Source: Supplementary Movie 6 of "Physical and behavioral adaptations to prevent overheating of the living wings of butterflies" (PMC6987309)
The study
The authors examine living tissue in butterfly wings, wing temperature under simulated sunlight, and behaviour when wings are heated. One part looks at hemolymph (insect blood) in wing veins and in scent pads, male pheromone organs lying in a pocket between the two wing membranes.

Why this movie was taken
It is part of the description of scent pads in the hickory hairstreak, Satyrium caryaevorus. A living butterfly was anaesthetised with CO2, scales were brushed off both wing sides, and the animal was fixed to slides with wax and filmed through a microscope with a CCD camera. No stain is mentioned for this movie. It opens with a wing drawing: scent pad yellow, red box around it. The microscope view follows, labelled 6x speed. This is the processed version: white dots added by the authors mark moving hemocytes (blood cells). The inset plots flow speed (µm/s); its red vertical line probably marks the current time. No clock or scale bar is visible in the frames supplied.

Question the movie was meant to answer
Do hemocytes move within the scent pad, and if so, where, in what direction and how fast over time?

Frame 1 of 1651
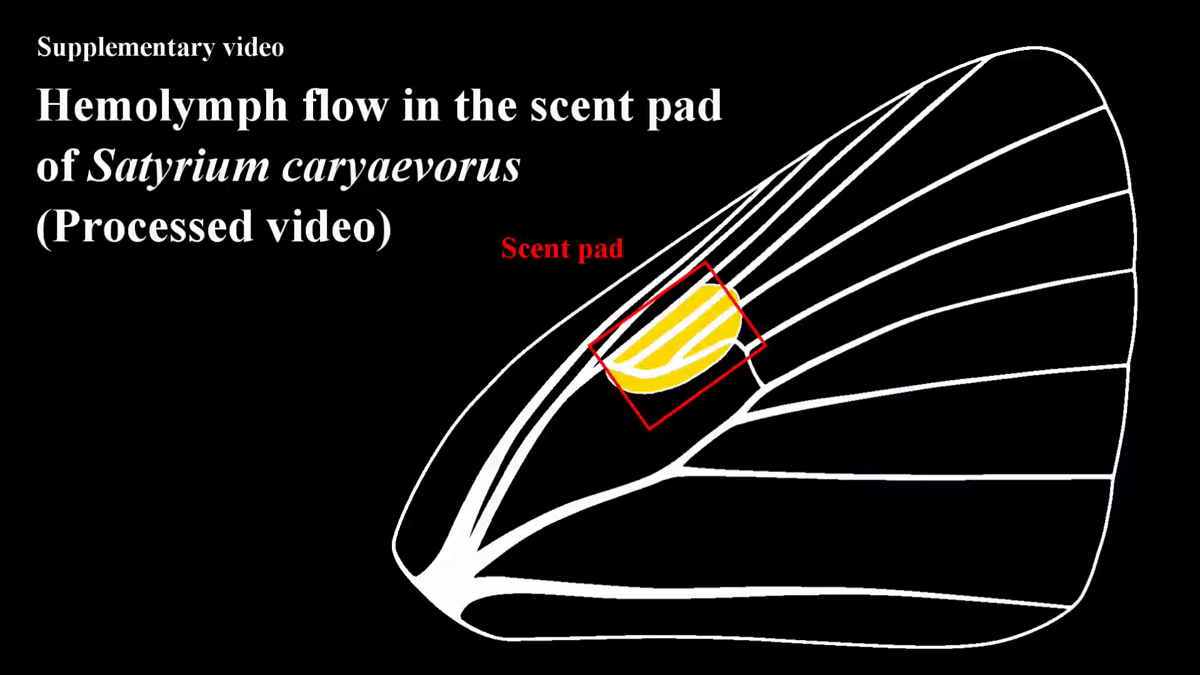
The scent pad is a male pheromone organ lying in a pocket between the two wing membranes. In the opening drawing it sits partway along the wing near the leading edge, and several vein branches run across or along it, so it lies right beside the wing's hemolymph supply. Insect wing veins are living tubes that typically carry hemolymph, a trachea and often a nerve. Work on other insects shows that hemolymph is moved through them by pulsatile organs in the thorax, helped by the dorsal heart and by pressure changes in the tracheae; in butterflies and moths the flow can be tidal, in and out, rather than a one-way circuit. Secretory cells in the pad would probably need this supply for water, nutrients and pheromone precursors.

The movie will test whether hemolymph enters the pad itself or only passes through the neighbouring veins. Hemocytes serve as natural tracers: they are largely carried by the fluid, so their paths and speeds report local flow, although cells that adhere or squeeze through narrow spaces would underestimate it. CO2 anaesthesia may also alter pumping.

This frame shows only the anatomical map, with no living tissue yet, so the pad's flow state is still unknown.

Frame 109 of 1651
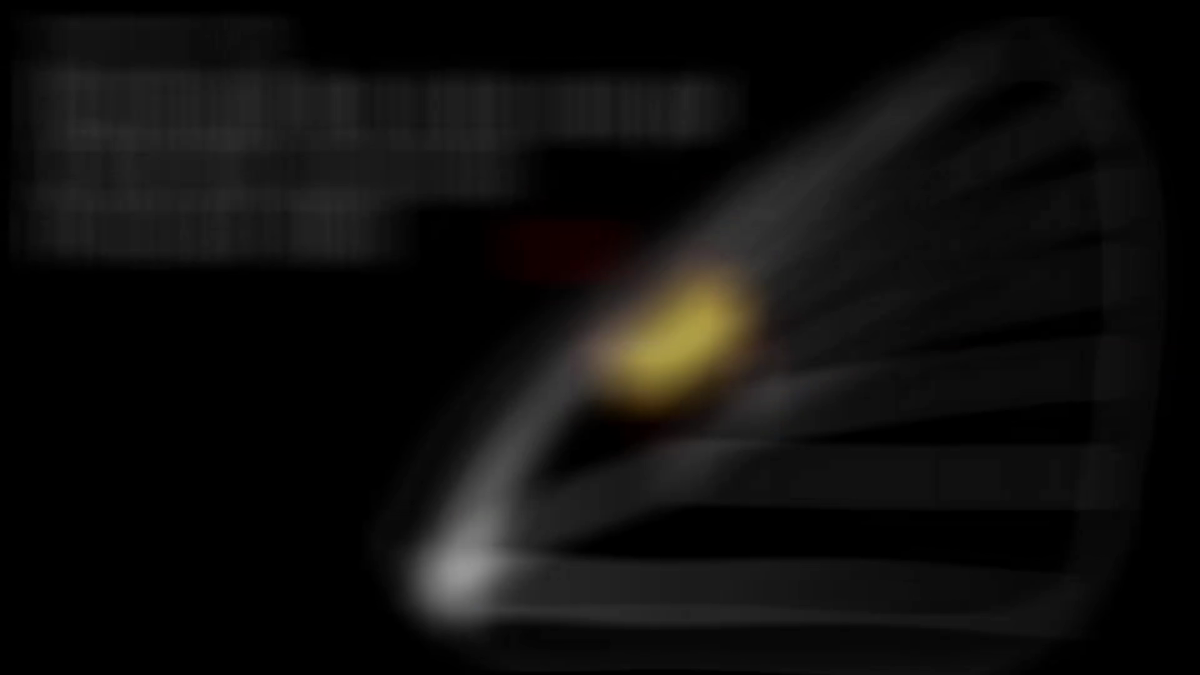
The butterfly's scent pad has not yet been shown as living tissue: the anatomical map stays unchanged and then blurs out as the movie changes scene, so nothing here reports hemocyte movement, flow direction or speed.

The map does suggest what to test next. The veins serving the pad arise from a stem that reaches back to the wing base and split into branches at the pad's basal end, and these branches continue toward the wing margin. Hemolymph could therefore probably reach the pad from the thorax side and leave distally, or reverse along the same route if flow is tidal. Hemocytes confined to those branches would mean the pad is only bordered by flow, whereas hemocytes crossing the tissue between them would show that the pocket itself is perfused.

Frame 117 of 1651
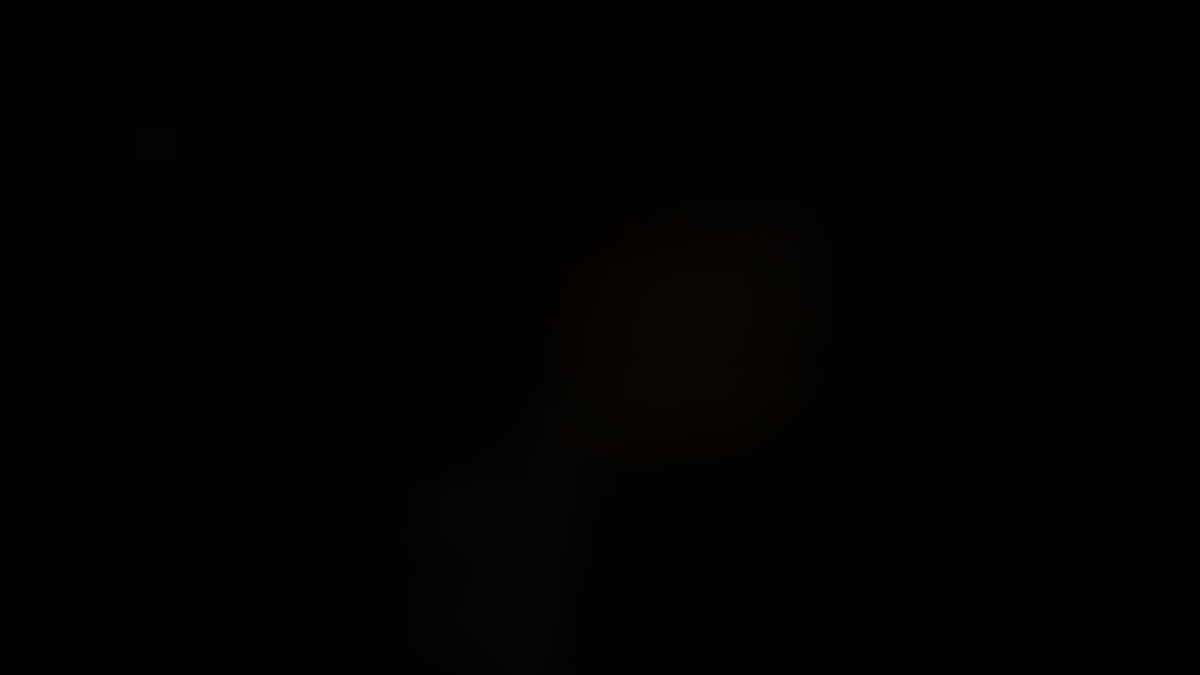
The living scent pad is still out of view. Over this interval the drawing of the wing only finishes fading to black, a scene change that says nothing about the tissue, so whether hemocytes enter the pad, which way they travel and how fast all remain open. The dimming should not be read as a loss of flow or any other change in the wing.

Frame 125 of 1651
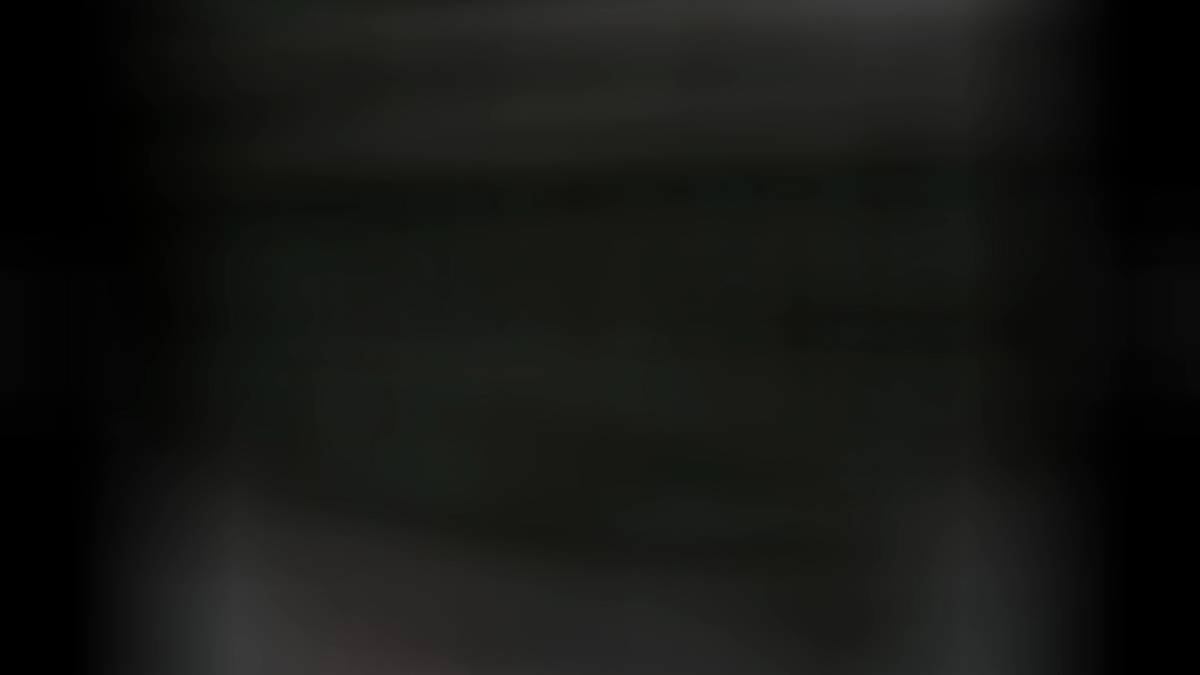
The living wing now comes into view, and the scent pad is probably the broad darker band lying between two much paler areas of wing. With no stain, that contrast would come from the tissue itself. A pad packed with secretory cells, and possibly pigment or leftover scale sockets, should absorb and scatter more light than ordinary membrane, which in a mature wing is mostly two thin sheets of cuticle with few living cells between the veins. Narrow darker strips run along one edge of the band and into it from one end. They could be veins or the pad's border, and if the inner strip is a vein it would be a possible route for hemolymph into the organ.

The view is still blurred and fading in, so the brightening is not a tissue response. No hemocyte can be followed yet, leaving flow inside the pad untested.

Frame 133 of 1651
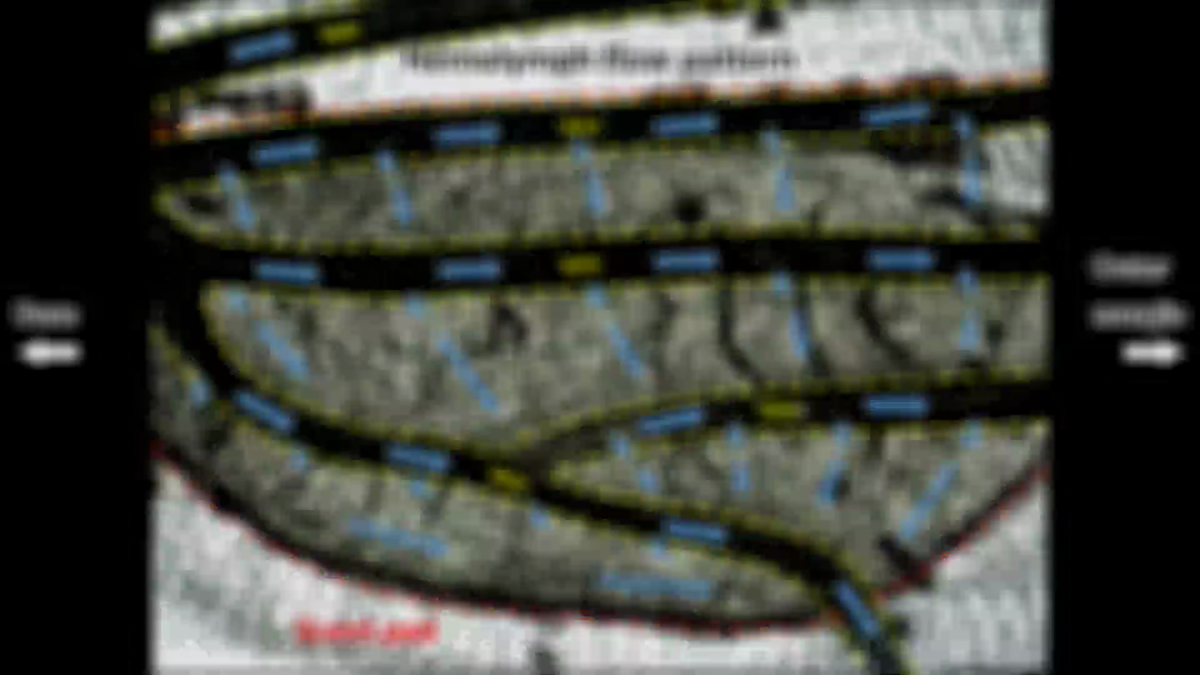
The scent pad is now laid out with its supply. Several dark veins border or cross it, and one forks within the pad, with one branch running toward what is probably the outer wing margin and the other leaving through the pad's far edge. The paler tissue between them is granular, as secretory tissue might be, and is crossed by fine, dark curved lines. These are probably air-filled tracheal branches supplying oxygen, though they could be folds.

The blurred caption appears to read "Hemolymph flow pattern". The authors' marks lie along the veins and also across the tissue between them, proposing that hemolymph leaves the veins and percolates through the pad. Such exchange would bring water and precursors closer to secretory cells than vein flow alone. Arrowheads are not yet readable, so direction is unclear.

This corrects my last note: the emerging view is an annotated image, not yet live footage, although the inner strip does prove to be a vein. The marks are interpretation; no hemocyte has moved.

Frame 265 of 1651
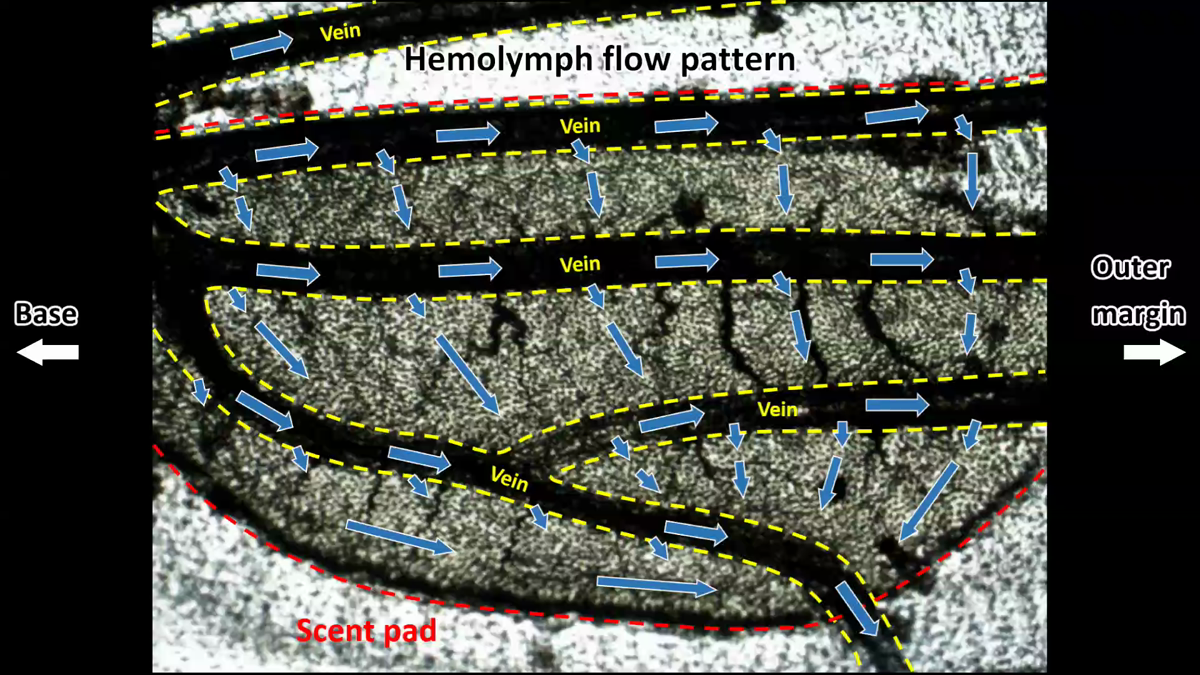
The scent pad, in the authors' now legible map, is perfused in one direction: hemolymph runs through every vein from wing base toward outer margin, and seeps from each vein's side into the pad tissue. Short arrows cross the vein borders at many points, so the supply is drawn as leakage along the vein's length rather than one inlet. Each sector drains toward the next vein or the pad's far border, where flow turns along the edge and converges near the vein that leaves the pad. Re-entry into veins is not drawn.

This pattern would need a pressure drop across the pad and a border that holds fluid in, probably where the two wing membranes are bonded. Flow should slow as it spreads through the wider tissue spaces. No return to the base appears, which argues against simple tidal flow, unless the arrows show only net direction.

The image is static, so no hemocyte has yet tested this.

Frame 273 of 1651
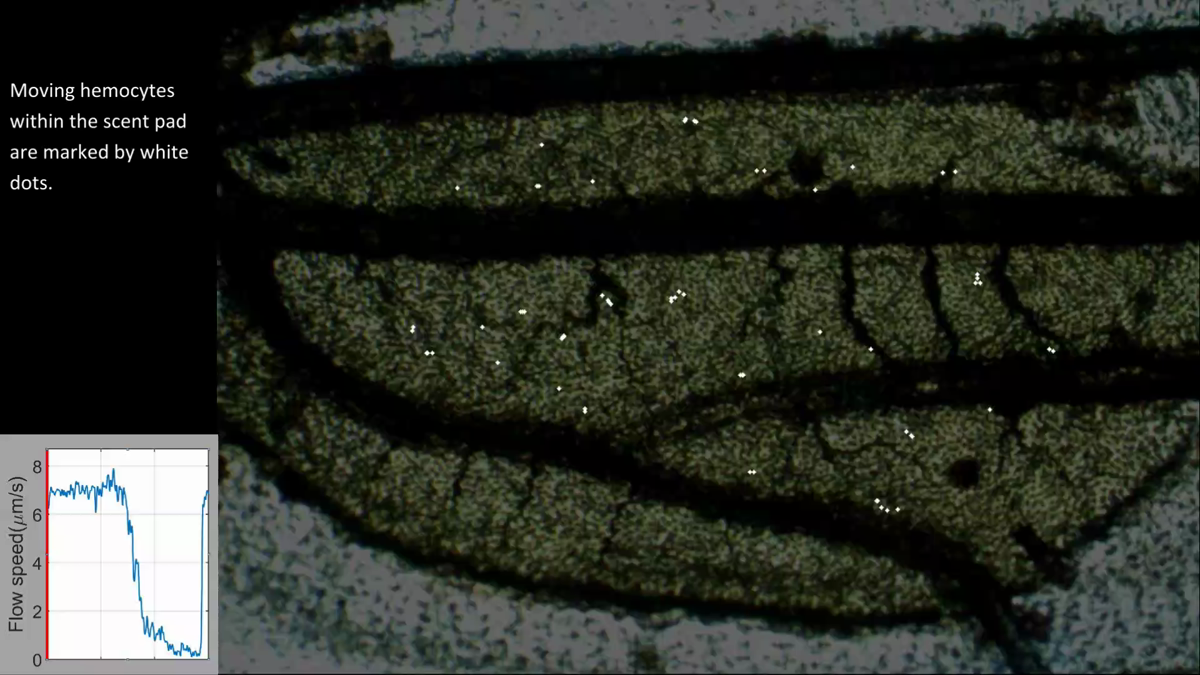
The scent pad is perfused in its own tissue, not merely bordered by flow: in the first live view, the authors' dots mark moving hemocytes between the veins, in the two sectors nearest the leading edge and in the one enclosed by the forked vein. Spaces between the pad's cells must therefore be wide enough for blood cells to pass. The strip along the far border has no marked cells yet, so its drawn flow remains unsupported. Few marks in the dark veins do not mean they are still, because the marking targets the pad and their opacity could hide cells.

More dots appear within moments, probably as tracking starts rather than as a surge of cells. Their paths are too short to confirm direction.

The time marker sits at the start of the speed trace, at about 6–7 µm/s. The trace forecasts a steady phase, a fall almost to zero and an abrupt recovery, which would suggest that the driving pressure is intermittent rather than that the pad becomes permanently blocked.

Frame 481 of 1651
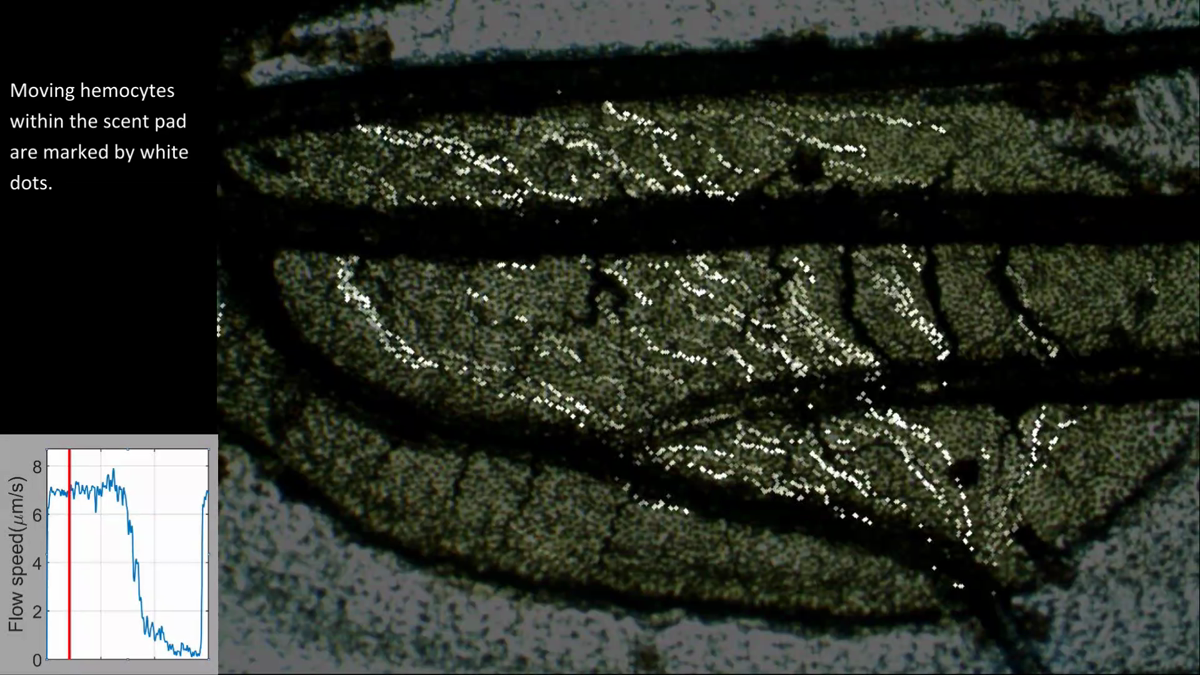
The scent pad is being perfused steadily without reversal. In the two sectors nearer the leading edge, hemocytes travel obliquely toward the rear and outer margin, more nearly along the veins in the first sector and more steeply rearward in the middle one. In the forked sector they converge instead: cells on the basal side run outward and rearward, while those nearest the outer margin slant rearward and slightly back toward the base. This supports the authors' map and argues against a tidal reversal within this short stretch.

Tracks crowd against the rear vein of the middle sector, and others begin just across it in the forked sector, with a few marks over the vein itself. Cells therefore probably enter that vein or pass across it. The funnel in the forked sector points to the place where a vein leaves the pad, which is probably a shared low-pressure outlet; fluid could be pulled from there as readily as pushed in from the base.

Paths are slightly wavy, as expected for cells threading between tissue cells. Speed stays near 7 µm/s with no large pulses, suggesting that narrow spaces damp any pumping. The far-border strip carries a few short tracks, so it is not unperfused, but its flow looks sparse. Because marks linger as trails, their density exaggerates the number of cells.

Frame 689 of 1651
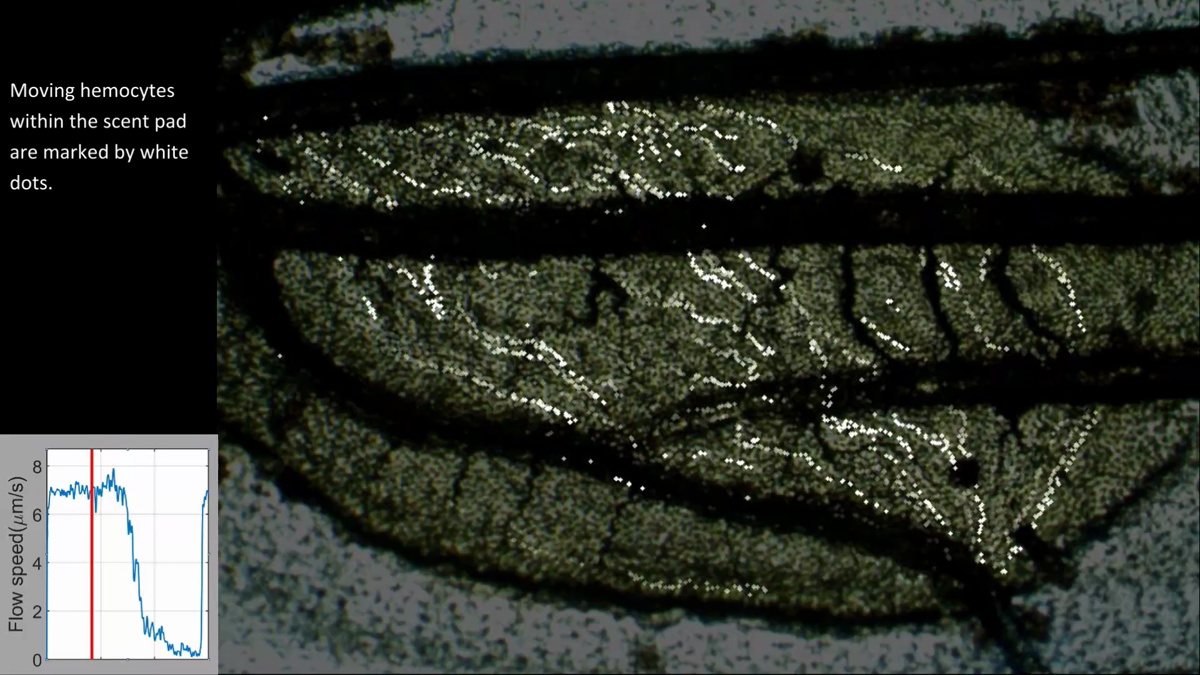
The scent pad is still perfused steadily, and successive hemocytes are supplying it along repeated routes. As older marks fade, fresh tracks appear on nearly the same lines, and the plotted speed stays near 7 µm/s, so neither the driving pressure nor the tissue's resistance has visibly changed.

In the middle sector, cells enter beside the leading-edge vein and cross toward the rear vein, many running parallel to the dark curved branches. If these are tracheae, the spaces alongside them may be easy channels that bring hemolymph and oxygen to the same secretory cells.

In the forked sector, tracks keep converging on the outlet from both sides, and those nearest the outer margin still slant back toward the wing base. Local direction thus follows the outlet rather than one uniform drift, as expected if pressure is lowest there.

The far-border strip has gained a track running along its edge toward the outlet, supporting the turn drawn on the map, though few cells take it.

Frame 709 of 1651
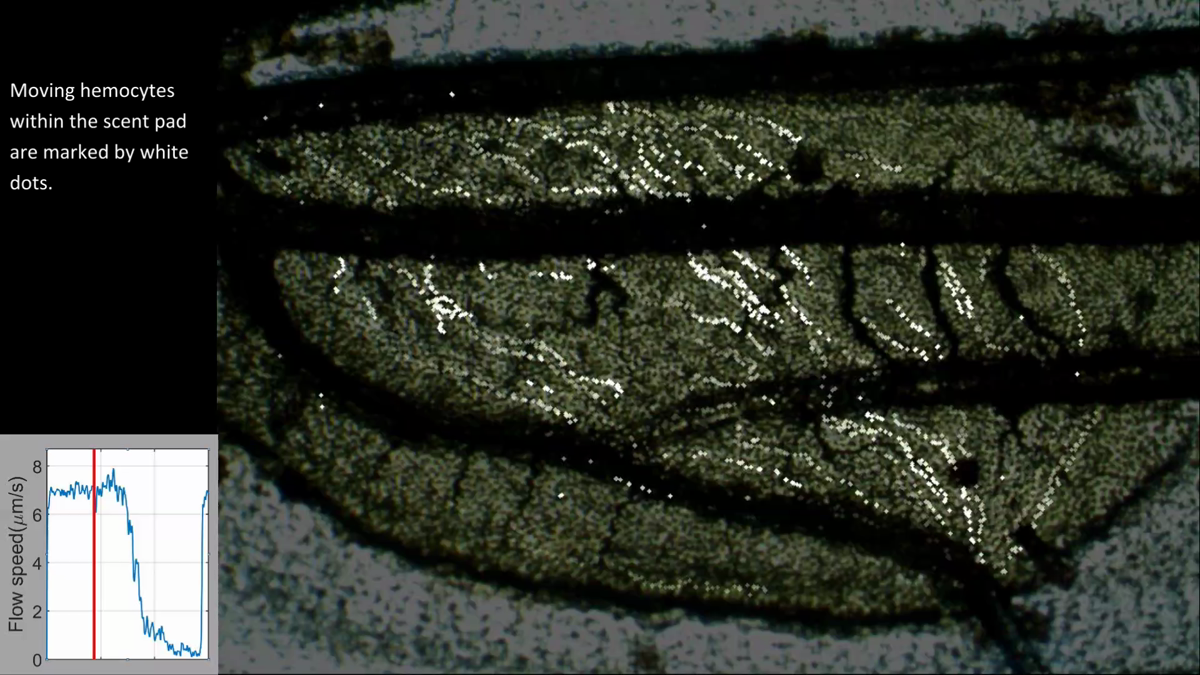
The scent pad remains steadily perfused, and new hemocytes enter the middle sector from beside its leading-edge vein while earlier ones move on toward the rear vein. One fresh track starts at the vein border and lengthens obliquely into the tissue. This fits seepage along the vein's side, although a cell hidden in the dark vein cannot be followed out of it.

Between the curved branches, probably tracheae, two neighbouring tracks extend side by side, and one nearly reaches the rear vein. Another runs closely along a branch. The branches therefore probably steer cells along adjacent channels, though whether they block crossing is unclear.

In the forked sector, hemocytes continue toward the outlet from the basal side, while the outer-side track fades with little renewal. The far-border track fades too, so supply there looks intermittent, or cells there are rarely marked.

Speed stays near 7 µm/s; the small notch at the time marker is brief, so driving pressure has probably not failed yet.

